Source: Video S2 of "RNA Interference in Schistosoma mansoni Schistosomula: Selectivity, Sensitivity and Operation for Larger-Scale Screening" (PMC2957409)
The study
The authors work out practical conditions for RNA interference in schistosomula, the young stage of the parasitic flatworm Schistosoma mansoni (Puerto Rican isolate), prepared by mechanically shearing the tails from infective cercariae. Before the RNAi work they compared seven defined culture media for keeping the parasites.

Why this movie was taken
It is one of seven matching recordings, one per medium. Here 200–300 newly transformed schistosomula were placed in a well of a 96-well plate in 200 µl DMEM (high glucose) with 5% FBS, penicillin and streptomycin, at 37°C and 5% CO2, and filmed on day 7. No dsRNA was added. Single-panel transmitted-light view, inverted microscope, 10× objective, colour camera; no fluorescent marker or stain, so brightness reflects only how translucent or dark each parasite is. 256 frames; the frame interval is not stated and no clock or scale bar is visible in the frames supplied.

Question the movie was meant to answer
What are the shape, translucency and movement of the schistosomula after a week in this medium?

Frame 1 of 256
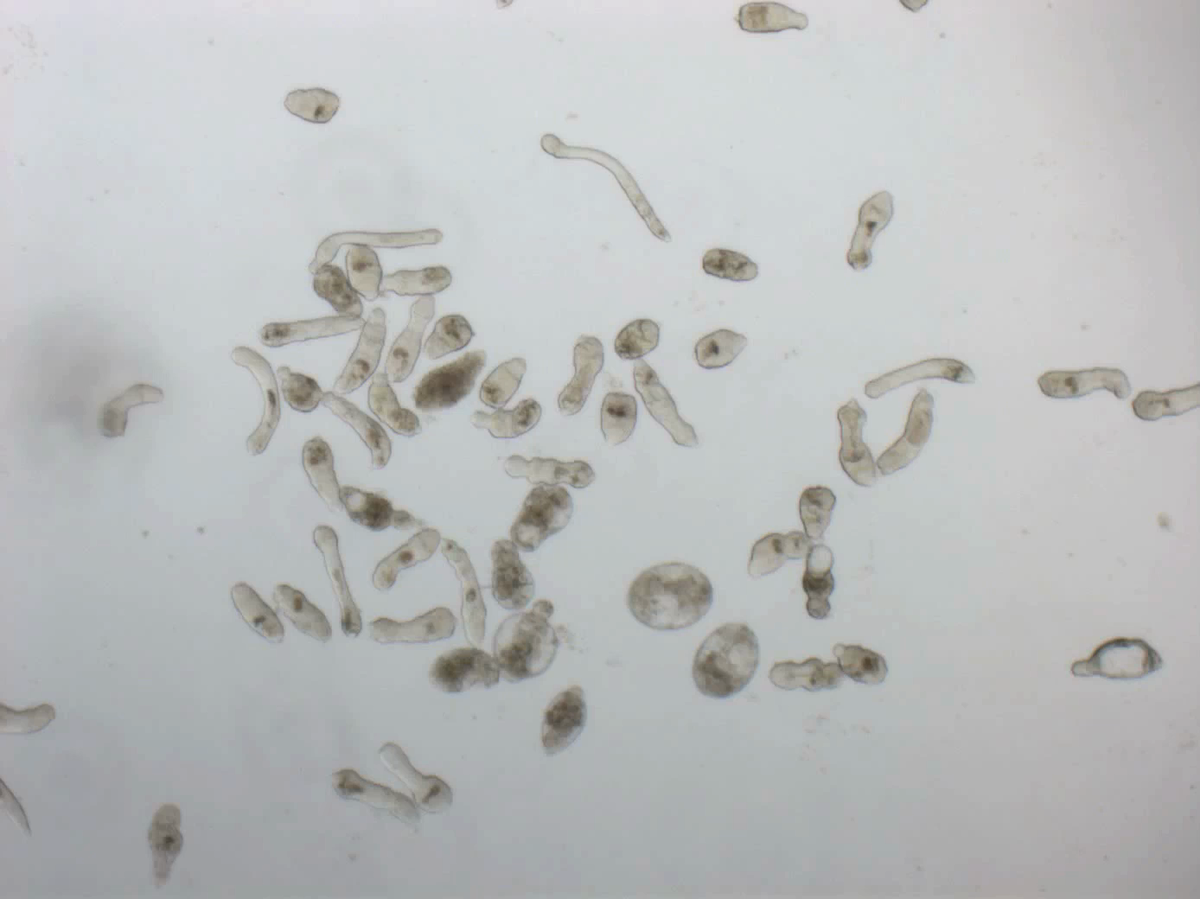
Each parasite here is a schistosomulum, a cercarial body that has lost its tail and is adapting to life inside a mammalian host. It is enclosed by a living syncytial tegument, which takes up nutrients and helps keep salt and water in balance. Beneath it, circular muscle squeezes the body long and thin while longitudinal muscle shortens it. In the host, the worm uses these movements to work through narrow vessels, becoming slender at the lung stage around a week after infection. With no dsRNA added, the movie tests whether DMEM with serum alone sustains that body for seven days.

The population is mixed. Many worms remain translucent and smooth-edged, each with a small dark internal patch, probably gut or residual gland material. Some are drawn out into thin threads, others are short or constricted at intervals, which suggests different phases of muscle contraction, though one frame cannot show movement. A minority look damaged: a uniformly dark, granular body lies in the central cluster, several worms are ballooned and mottled, and one surrounds a large clear cavity. The ballooning probably reflects failing tegumental or osmotic control, and the darkening degenerating tissue. Whether those worms are dead must be judged from movement.

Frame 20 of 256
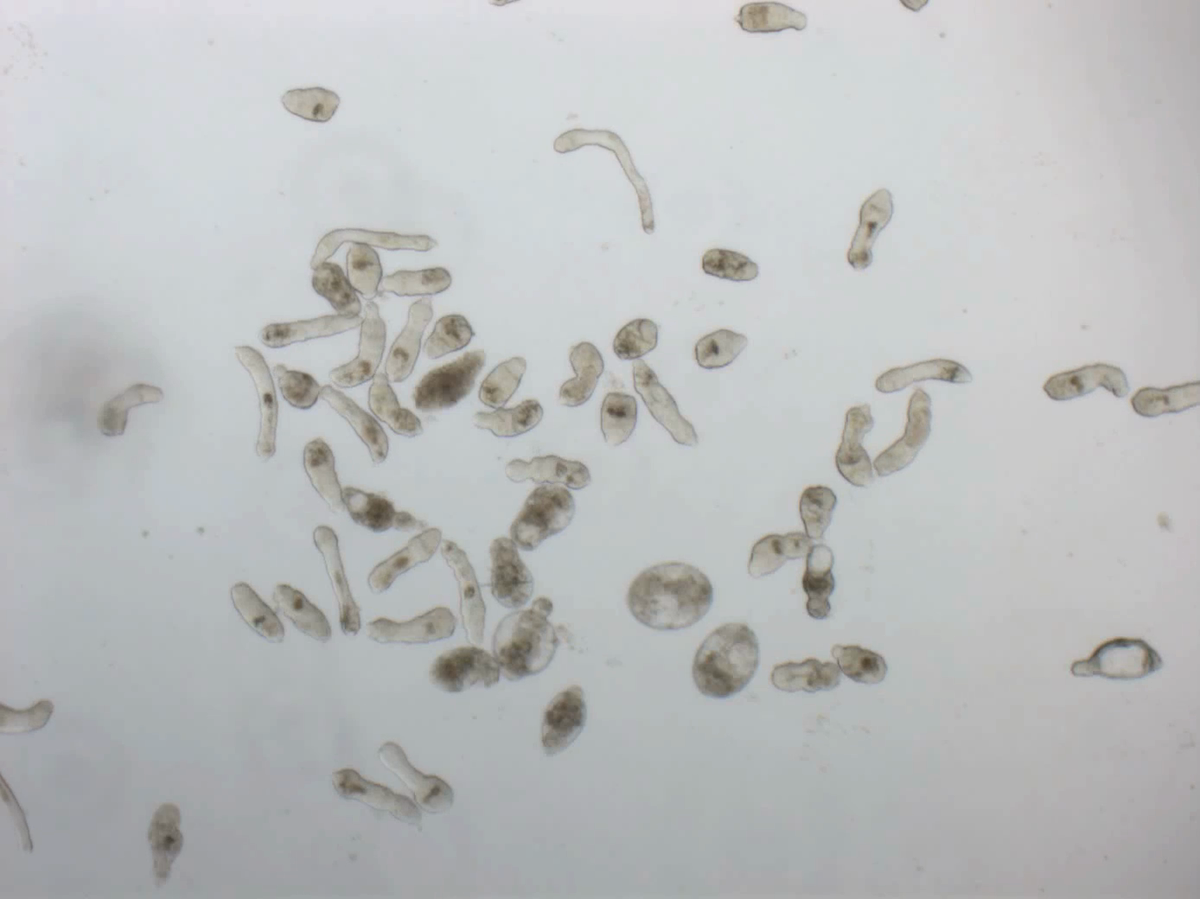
The translucent schistosomula are alive and their muscles are working: they bend and change length in place, with little net travel. The thread-like worm beyond the cluster first straightens, then in the last few frames folds sharply near its knobbed end with little change in overall length. That points to longitudinal muscle shortening on one side, since contraction all round would shorten the whole body. A short worm at the cluster's edge curls into a kidney shape, one inside the cluster becomes L-shaped, and another on its far side uncurls. A long worm on the opposite side of the well shortens modestly. The worms move out of step, so each is probably driven by its own nervous system rather than by fluid drift.

The dark granular body, the ballooned worms and the one with the clear cavity keep their shape throughout. This fits lost muscle function or death, but the interval is too short to prove it: several translucent worms also barely move.

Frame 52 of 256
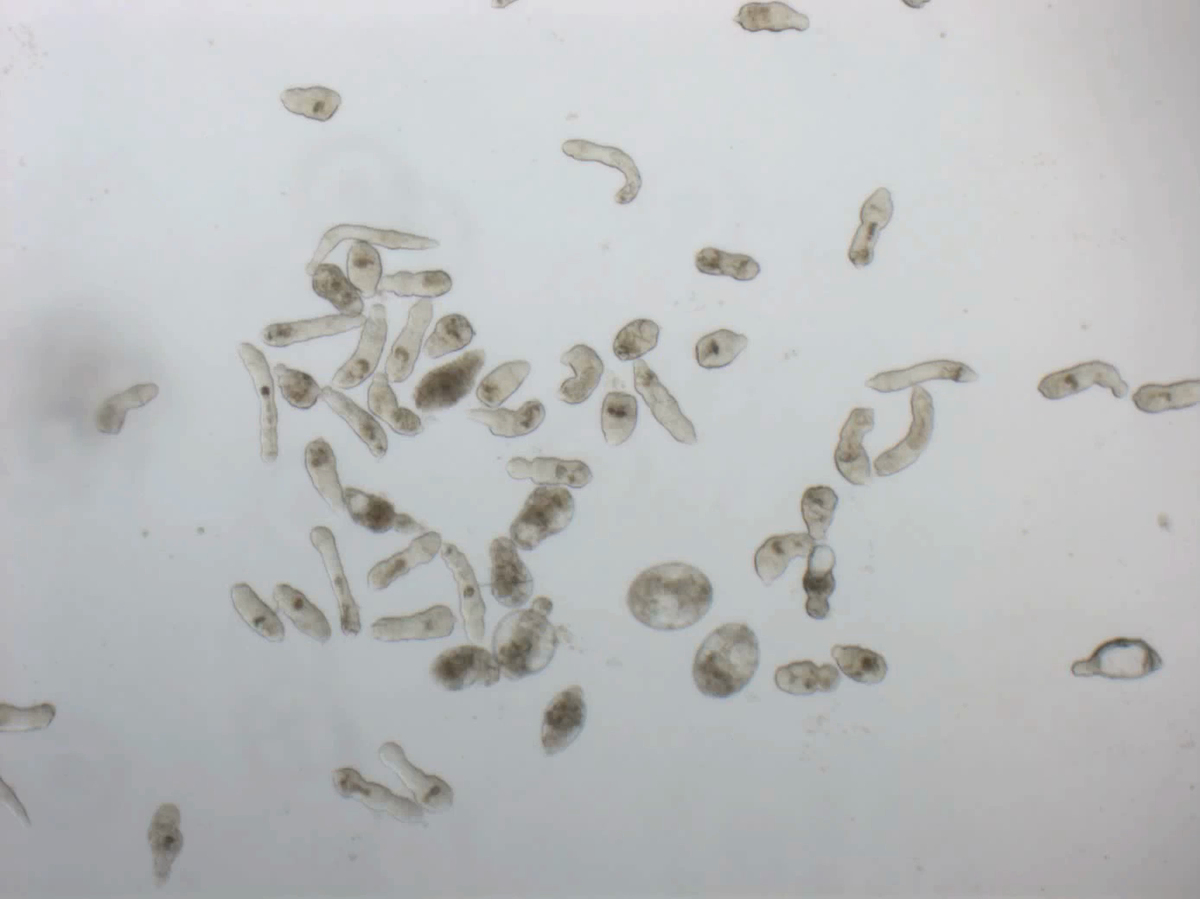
The live schistosomula keep cycling between shortening and extending, so the muscle layers under the tegument still work against each other on day 7. The thread-like worm now contracts along its whole length: it loses almost a third of it and thickens by about a fifth, close to what a body of constant volume should do when longitudinal muscle shortens it. Flatworms have no body cavity (PMC3379954), so tissue packed inside the muscle coat, rather than a fluid-filled space, probably transmits this force. From about midway, its far end also hooks over, so a one-sided contraction is added to the general one.

Other worms do the opposite. The long worm across the well that shortened earlier stretches out again to a narrow tip, probably through circular muscle squeezing, and one at the top of the cluster tapers its free end. A compact, mottled worm nearby lengthens slightly and pinches at the waist late on, so a dark, granular interior does not by itself mean death. The kidney-shaped worm deepens its notch.

The ballooned worms, the uniformly dark body and the one with the clear cavity still show no shape change, strengthening the case for lost motility.

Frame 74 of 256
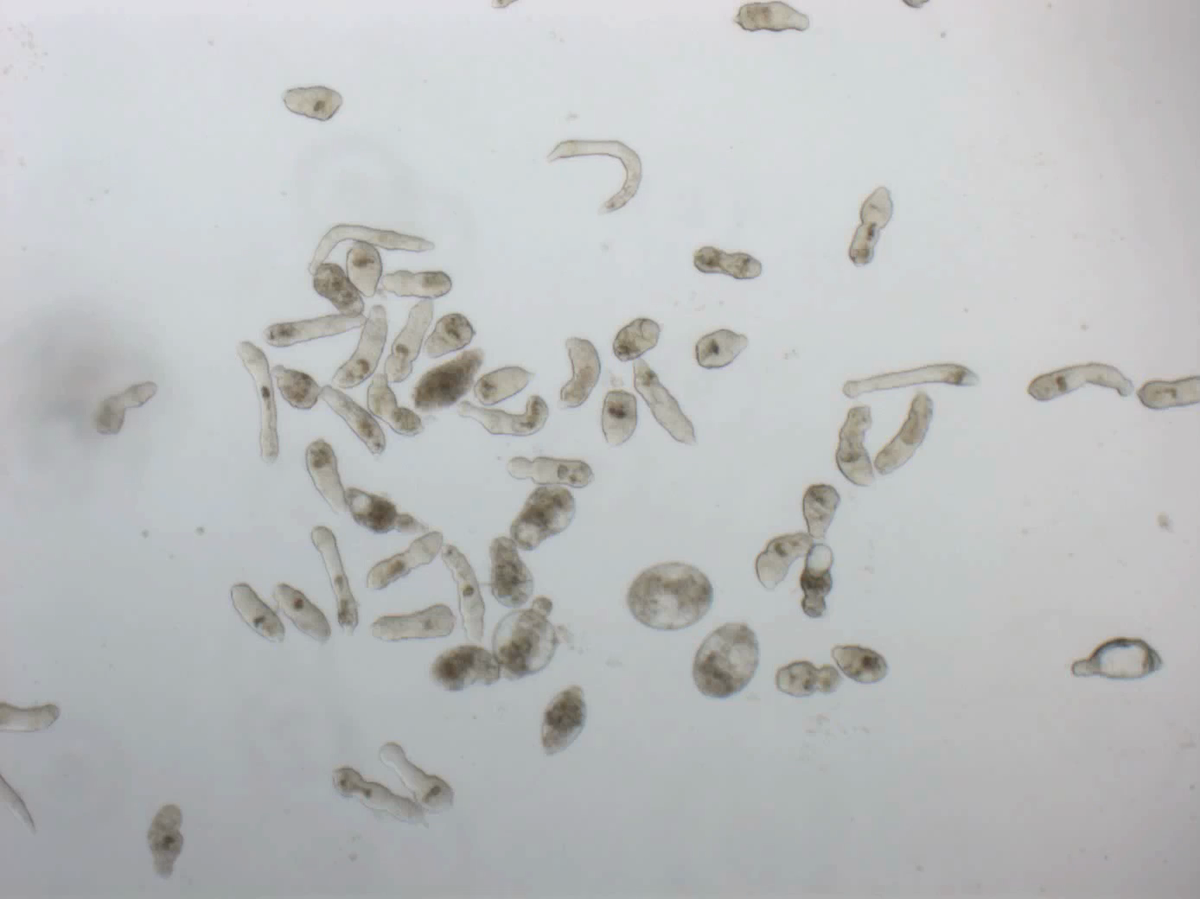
The schistosomula that had been contracted are now lengthening again, so each muscle layer can still reverse the other's action. The largest change is in the thread-like worm, which stays short and hooked for most of the interval, then gains about 40% in length and thins within its last seven frames, keeping its bend. Circular muscle probably squeezes it out while one side stays contracted.

The long translucent worm across the well extends earlier, gaining about a quarter in length in the first few frames. Its dark-patched end barely moves while the opposite end slides out as a thin point, which then rounds into a blunt tip and mostly holds. The same circular squeezing probably displaces tissue into the advancing end, with the tip filling or relaxing afterward. Its stationary rear may be gripping the plastic, but no attachment is resolved.

The kidney-shaped worm opens its notch, so that notch was a reversible contraction rather than damage. A neighbour inside the cluster instead extends a slender end and curls the other.

The ballooned worms, the uniformly dark body and the large-cavity worm still show no shape change.

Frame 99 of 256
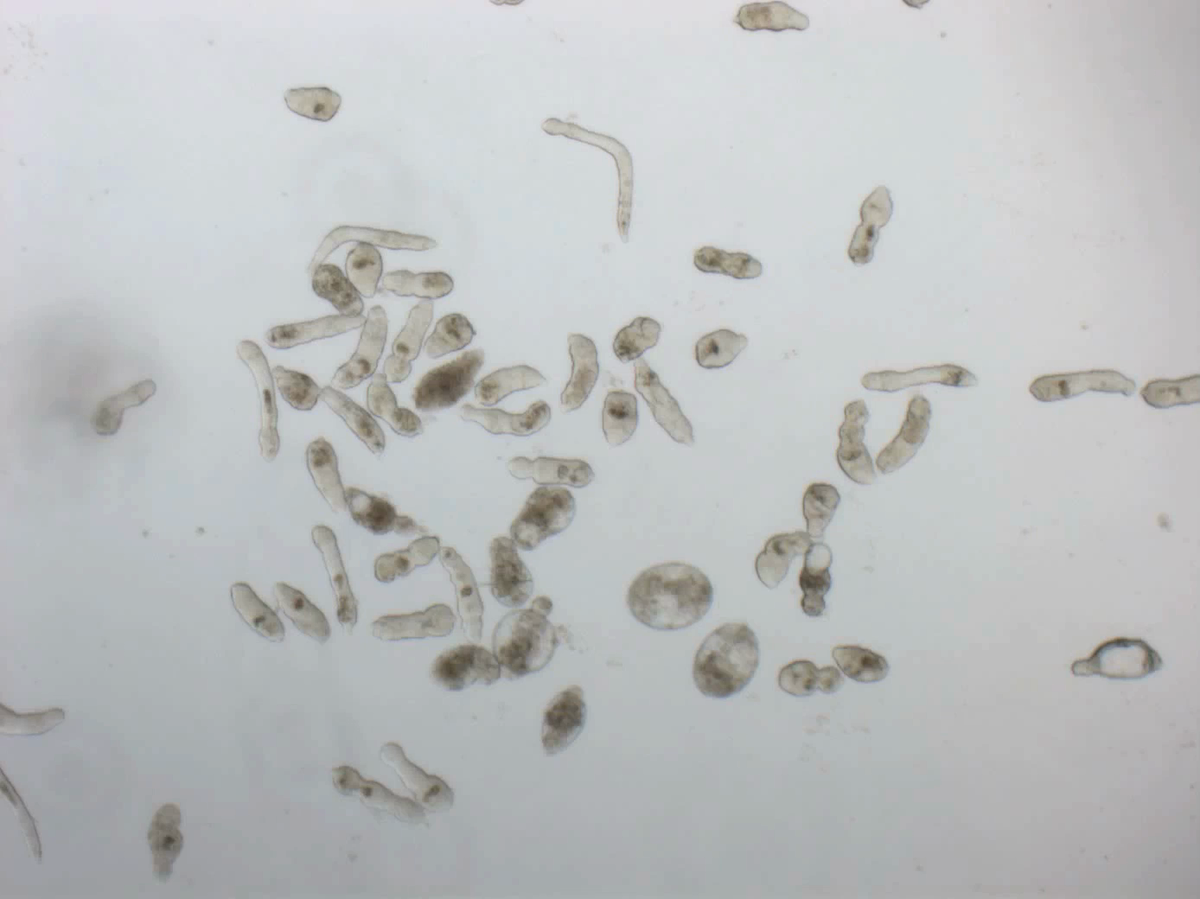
The schistosomula continue to alternate between lengthening and shortening, each on its own schedule. The thread-like worm keeps lengthening at first, by about a sixth, and then reverses before the interval ends, keeping only about a tenth of extra length. Its hook opens throughout, so one-sided longitudinal contraction is probably relaxing even after general shortening has begun. A sharper corner remains midway along the body, so that stretch may still be contracted on one side. The end opposite the hook changes early from a point to a small knob, which then persists; tissue pushed into the tip could explain this.

The long translucent worm across the well also shortens. It holds its extension at first, then steadily withdraws the blunt tip while its dark-patched end stays put, giving up nearly all of its recent gain. Repeated movement at one end fits anchorage of the other, though adhesion is still unproven. Within the cluster, one oval worm draws out a tapering end and another shortens and pinches at the waist.

The ballooned worms, the uniformly dark body and the large-cavity worm remain unchanged.

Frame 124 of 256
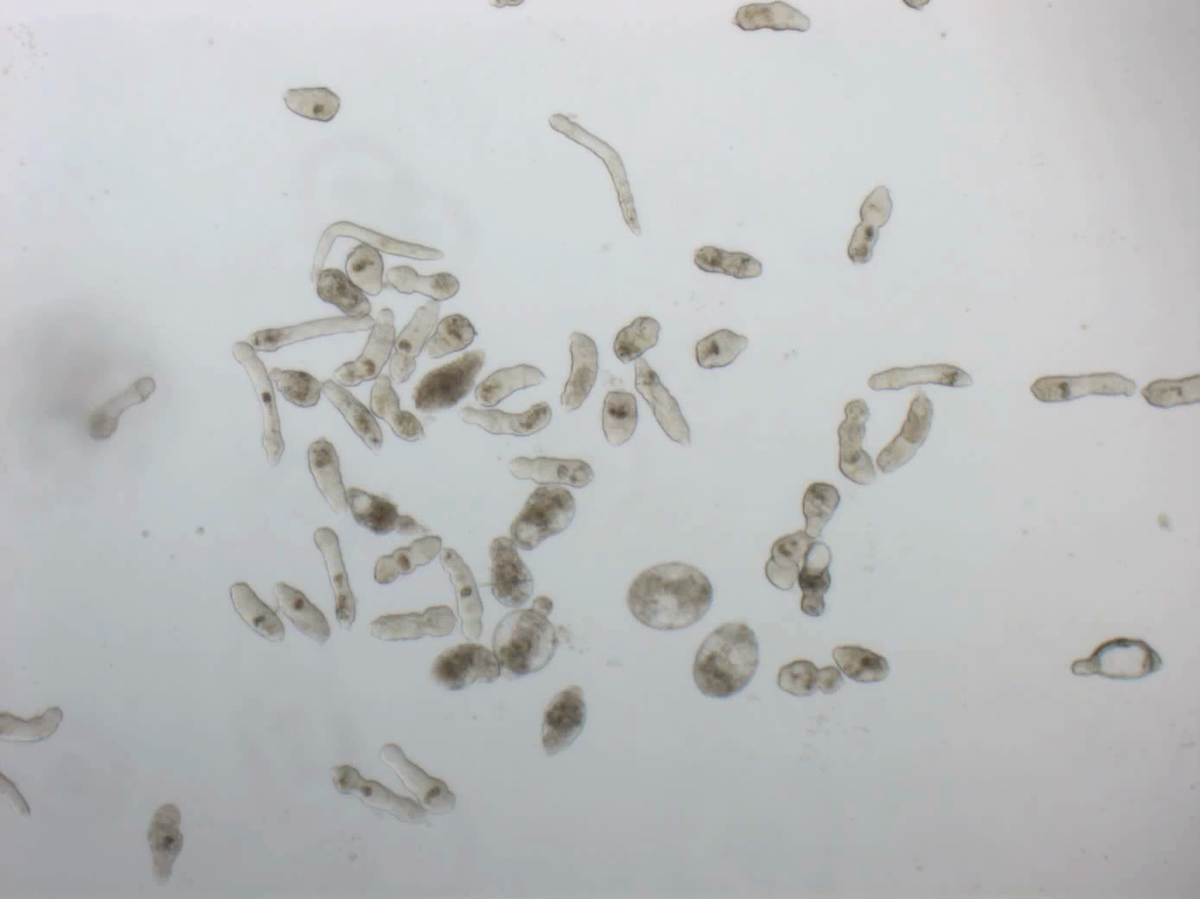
The schistosomula keep switching between the two muscle layers, and some now reverse their previous action. The thread-like worm goes on opening its bend but also shortens by roughly a tenth and thickens slightly, so longitudinal muscle is probably contracting more evenly around the body instead of mainly on one side. The long worm across the well withdraws its blunt tip a little further. Below it, a worm touching a body with a clear compartment folds almost double at its waist, as strong longitudinal contraction on one side would do.

On the cluster's outer side, a long worm lengthens by about a quarter, mostly late, and its dark-patched end leads. Extension is therefore not confined to the end opposite the patch. Another worm deepens a waist, as local circular contraction would do.

At the cluster's outer edge, a slender worm's elongated internal patch becomes a compact spot late on while body length hardly changes. Gut contraction may be gathering its contents, though body rotation could look similar.

The ballooned worms, the uniformly dark body and the isolated large-cavity worm still show no active shape change.

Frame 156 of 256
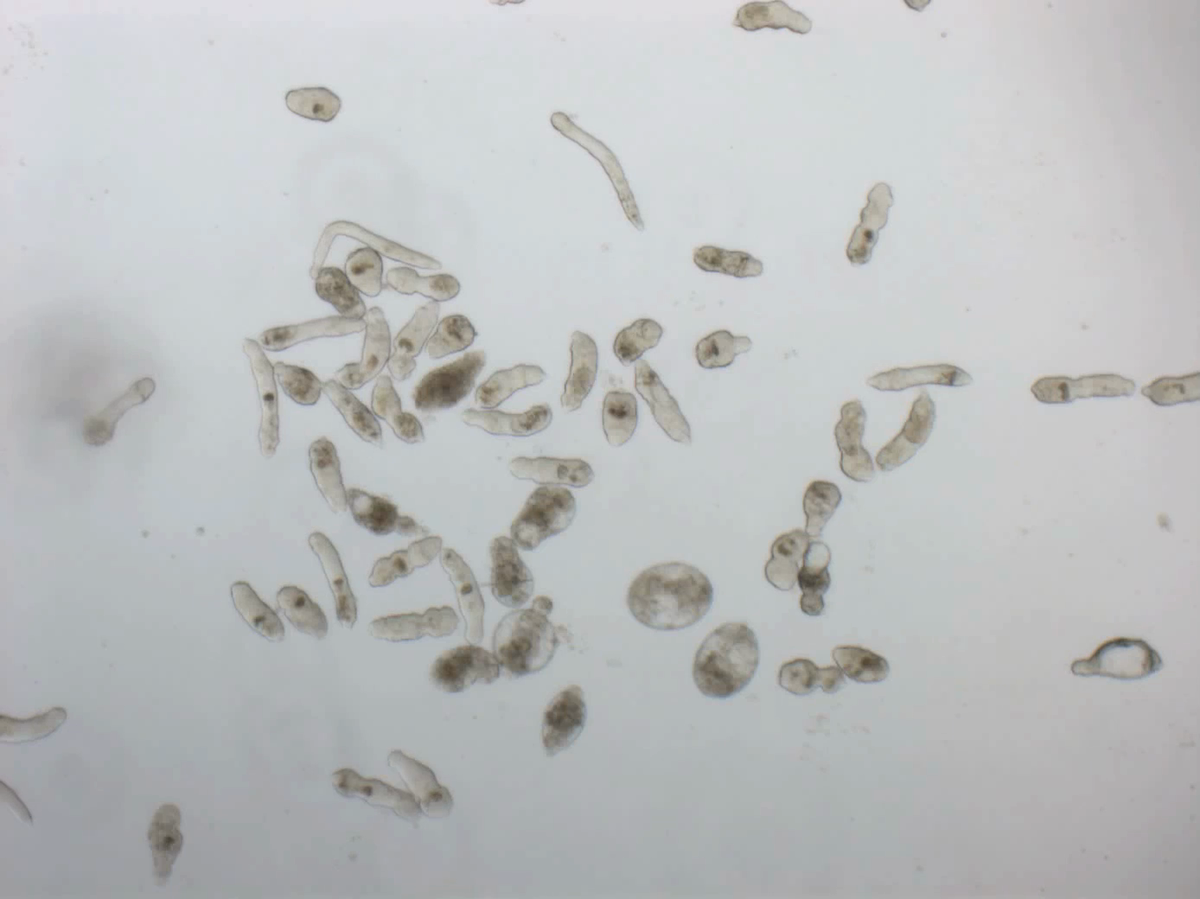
The live schistosomula now work mostly on their ends and waists, so muscle can act on one stretch of a worm while the rest holds still. An angular oval worm between the cluster and the well's far side progressively pushes out a narrow, blunt knob from one end, while its dark-patched portion stays put. Local circular squeezing is probably driving tissue forward.

At the cluster's outer edge, the slender worm with the compact patch draws its rounded end to a point within the first half of the interval, and the point becomes a narrow, blunt nub by the end, as if the drawn-out tip then fills or relaxes. At the cluster's lower edge, a short oval worm rounds up quickly at the start and then holds, as longitudinal contraction would do. Its knobbed neighbour thins and bends slightly. Far below the cluster, one of a touching pair takes in its knobbed end and thickens. In the second half, a two-lobed worm apart from the cluster changes its pointed end to a blunt, broader one, probably as that end relaxes or fills.

The thread-like worm only straightens a little more. The ballooned worms, the uniformly dark body and the isolated large-cavity worm show no active movement while their neighbours do, again favouring lost motility.

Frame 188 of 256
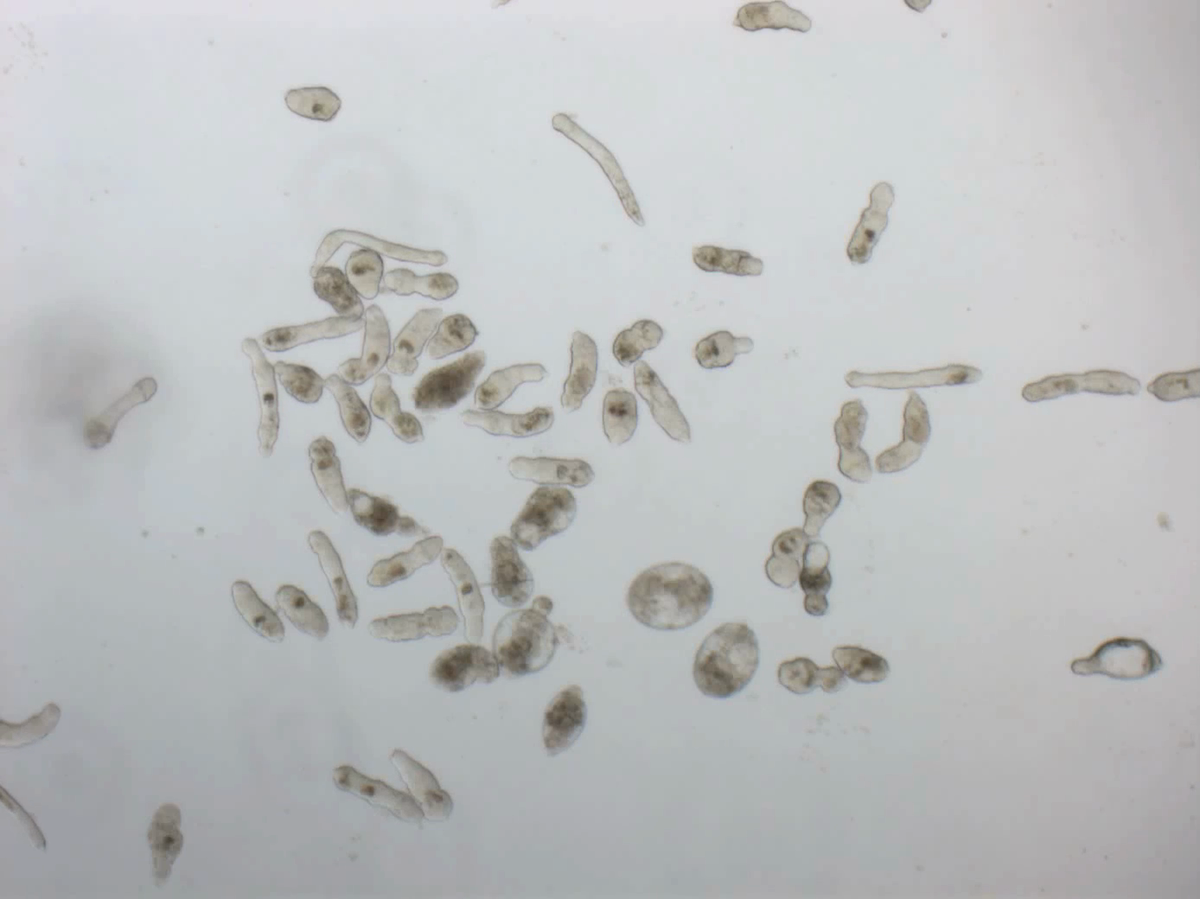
One schistosomulum now shows how far healthy muscle can stretch the body. The translucent worm across the well lengthens by almost half early in the interval, first bending and whipping out a thin, pointed end. Circular muscle is probably squeezing it out, with one-sided longitudinal contraction adding the bend. The worm then straightens, its point fills to a small knob, and it gives back about a third of the gain as longitudinal muscle presumably takes over. Its dark-patched end also pushes outward before partly retreating, so my earlier suggestion of firm anchorage there looks weaker.

Its farther neighbour lengthens more slowly, and its compact dark patch stretches and fades. If that patch is gut content, body elongation is probably spreading it out. The curved worm beneath bends more tightly, while one at the edge of view narrows to a point and then thickens again.

The ballooned worms, the uniformly dark body and the isolated large-cavity worm still show no active movement.

